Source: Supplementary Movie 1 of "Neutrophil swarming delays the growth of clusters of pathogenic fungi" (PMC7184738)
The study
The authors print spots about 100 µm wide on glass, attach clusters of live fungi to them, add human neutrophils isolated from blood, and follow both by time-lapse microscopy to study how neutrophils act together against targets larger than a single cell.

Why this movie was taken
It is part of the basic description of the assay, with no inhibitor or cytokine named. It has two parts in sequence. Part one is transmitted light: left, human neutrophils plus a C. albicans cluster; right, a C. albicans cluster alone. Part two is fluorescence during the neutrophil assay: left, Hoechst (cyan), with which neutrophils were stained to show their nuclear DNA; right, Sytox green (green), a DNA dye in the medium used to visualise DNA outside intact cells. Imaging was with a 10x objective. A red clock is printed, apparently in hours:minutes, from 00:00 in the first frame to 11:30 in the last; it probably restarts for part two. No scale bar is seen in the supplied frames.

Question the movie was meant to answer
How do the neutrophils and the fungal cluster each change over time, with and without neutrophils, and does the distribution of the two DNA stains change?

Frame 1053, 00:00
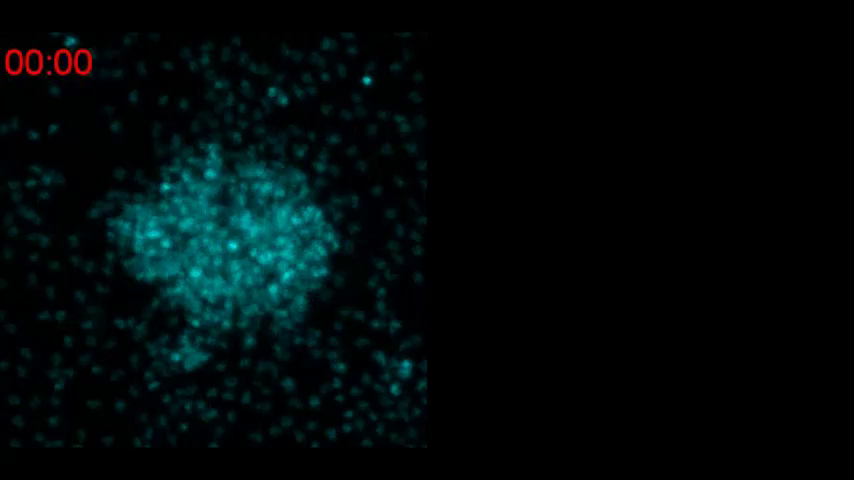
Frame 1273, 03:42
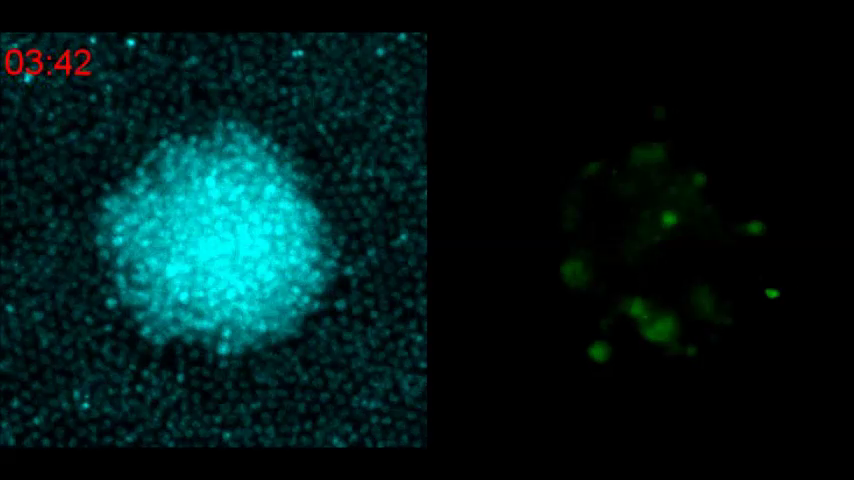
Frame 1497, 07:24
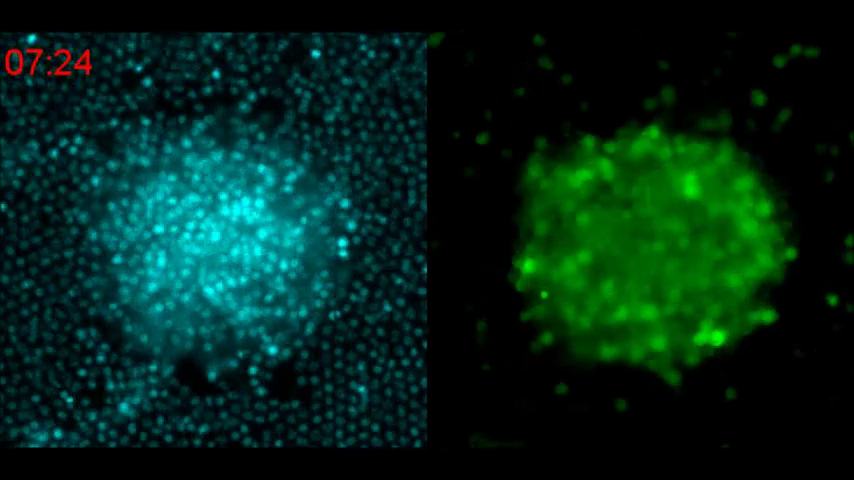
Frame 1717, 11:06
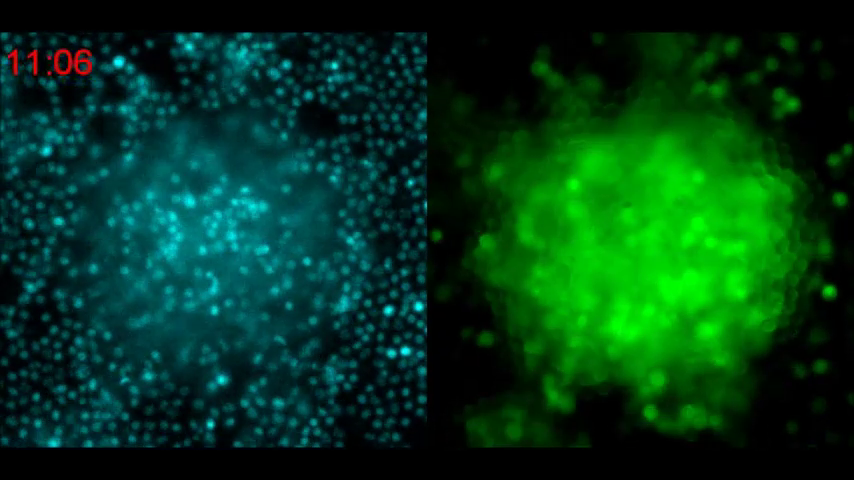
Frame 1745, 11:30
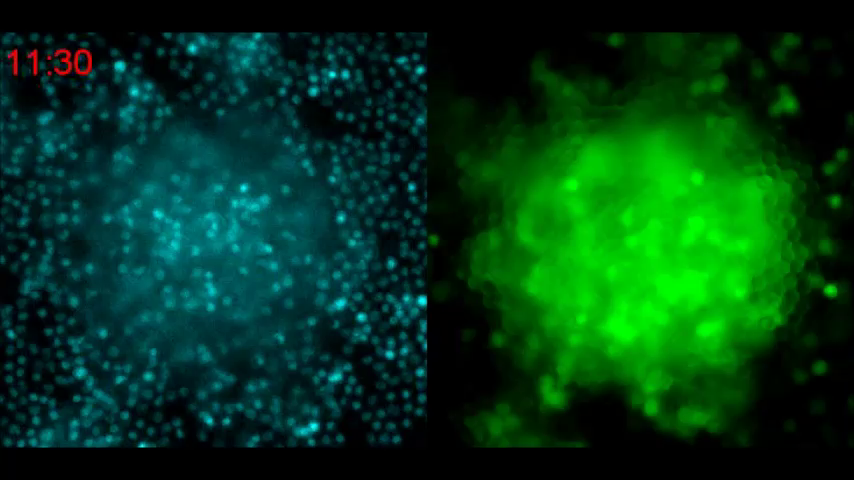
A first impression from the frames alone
A late second focus of gathered nuclei becomes Sytox-positive. Seen: from about 07:24 brighter Hoechst nuclei gather toward the lower-left corner, with a loose band of bright nuclei between there and the swarm. Sytox is barely visible there at 07:24, clear by 09:00 and a broad patch by 10:42 to 11:30. The notes describe no late recruitment in transmitted light and do not treat this as a separate focus. Inference: this could be a late secondary swarm on stray yeast or an escaping hypha, aggregation around released DNA, or an existing cluster drifting into view. If gathering really begins near 07:00, DNA exposure follows within about two hours, faster than swarm-wide exposure in the main swarm, as if the cells were primed or aged.

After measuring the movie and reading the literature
Late side patch of neutrophils exposes its DNA
About seven hours in, one small patch of neutrophils at the lower-left edge of the picture becomes brighter in the nuclear stain and stains for exposed DNA at about the same time. It is one of several late patches in this field, and similar ones can be seen in the paper's own Figure 2a.

The trigger of this event cannot be decided from the movie: there is no fungal channel, the patch is cut by the frame, and my tracking of nuclei failed its positive control. What follows concerns one patch in one recording.

Human neutrophils swarm over a Candida cluster and later expose DNA. The first reader noted a separate lower-left focus where nuclei gather and then expose DNA. The patch is real. Nuclear stain along that edge sat at background until 7.2 h, reached about twice background at 7.5 h and stayed high. The DNA stain grew from nothing at 6.8 h to 808 pixels at 7.8 h and 2406 at 10.8 h. Bottom-right control sites stayed dark, and later field drift was a few pixels.

The two-hour delay is not. Inside the patch, DNA stain first appears at 7.1-7.2 h and nuclear stain rises at 7.3-7.4 h: the same within about 12 minutes, with order unresolved. Most of the stained area does come later, but the case for primed cells lacks a basis. Nor is this a single fixed focus: the stained centroid shifts along the edge, through movement or through sub-patches coming and going.

It is also not unique. Of six peripheral sites that gain DNA stain, chosen by eye, nuclear stain rises clearly at three, modestly at one and not at two; one control site brightens with little DNA stain. The number of resolved nuclei at the patch never rises. Gathering is therefore inferred from brightness and overlap, and condensation or stacking could contribute.

The paper pictures the phenomenon without describing it. Fig 2a shows late side patches in a wider field, some with fungal signal and some without visible signal. Fig 1c plots delayed swarms on small yeast clusters. Against generality, the Supplementary Fig 3 series show no clear side focus. Supplementary Fig 4 supports NETs inside swarms only, so the patch's DNA could be NETs or lysed cells.

The best-supported account is a small, changing secondary cluster within the general late rise in DNA exposure, possibly triggered by stray yeast or a hypha. A fungus-free clump seeded by dying cells is the novel reading and remains untested. The nearest published work is the source paper itself; induction of NET release in neighbours and secondary waves after cell death are already in print. What remains new is small: the joint timing of the two dyes in one side patch.

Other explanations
1. Stray yeast or hypha as trigger (about 0.4; compatible with the best account). For: in Fig 2a fungal signal lies at the top-edge clump and a faint streak near the right-edge patches. Against: Fig 2a lower patches show no visible fungal signal; earliest plotted escape is about 8 h. Untested here: no fungal channel.

2. Fungus-free clump around dying cells or released DNA as trigger (about 0.3). For: Sytox is present at the start of the Hoechst step. Against: order unresolved; no causal test; weak fungal signal may be missed in Fig 2a.

3. Brightening without recruitment, for example nuclear condensation, overlap or out-of-focus stacking (about 0.25). For: resolved nuclei do not increase. Against: local bright clumps visibly form at the edge at 7.4-7.6 h.

4. Existing clump entering from below (about 0.15). Field shift after 6.4 h is only about 2 px in y and 8 px in x, excluding stage drift as the cause. A crawling clump is not excluded. A neighbouring printed spot is unlikely, as Supp Fig 1 shows spots about 5 scale bars (about 500 µm) apart, but the movie has no scale.

5. Display or bleed-through artefact (below 0.05): Hoechst-bright sites can be Sytox-dim and the reverse.

6. Primed cells exposing DNA faster: rests on the two-hour interval, which was not confirmed.

Rivals 1-4 overlap; values do not sum to 1.

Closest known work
Nearest: PMC7184738 (source, opened). Same assay; delayed swarms (Fig 1c) and unremarked late peripheral patches (Fig 2a). What is left: timing of the two dyes in one side patch, and that side patches vary in whether Hoechst rises.

PMC10980821 (passages opened): NETotic cells induce NETosis in neighbours, limited to the plaque edge. Differs: no fungus, no separate cluster.

PMC10777075 (passages opened): under CK-666, death in swarms is followed by secondary waves of intact cells. Differs: inhibitor, same target.

PMC12256248 (passages opened): swarms on hyphae with slower Sytox than on yeast clusters. Bears on rival 1.

PMC11705959 (passages opened): same platform, target measurements only.

PMC8298094: search abstract only, not opened.

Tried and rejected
Directed movement: linking between 6-min frames gave 0.3-0.6 px per step inward at 7.2-9.0 h, but the positive control gave -0.03 and -0.13, so the test is void.

Sytox earlier than Hoechst: withdrawn from my first draft; the earliest pixels are a separate spot at x<28.

Clear movement of the patch: weakened to a shifting centroid.

All peripheral patches are gatherings: not supported, clear Hoechst rise at only 3 of 6.

Registering the two panels by cross-correlation: peak correlation only 0.04, so no offset correction was applied; offsets of several px are possible.

Drift from time zero: registration jumped by 150 px early and is unusable; only later change is quoted.

Movie 2: no Sytox.

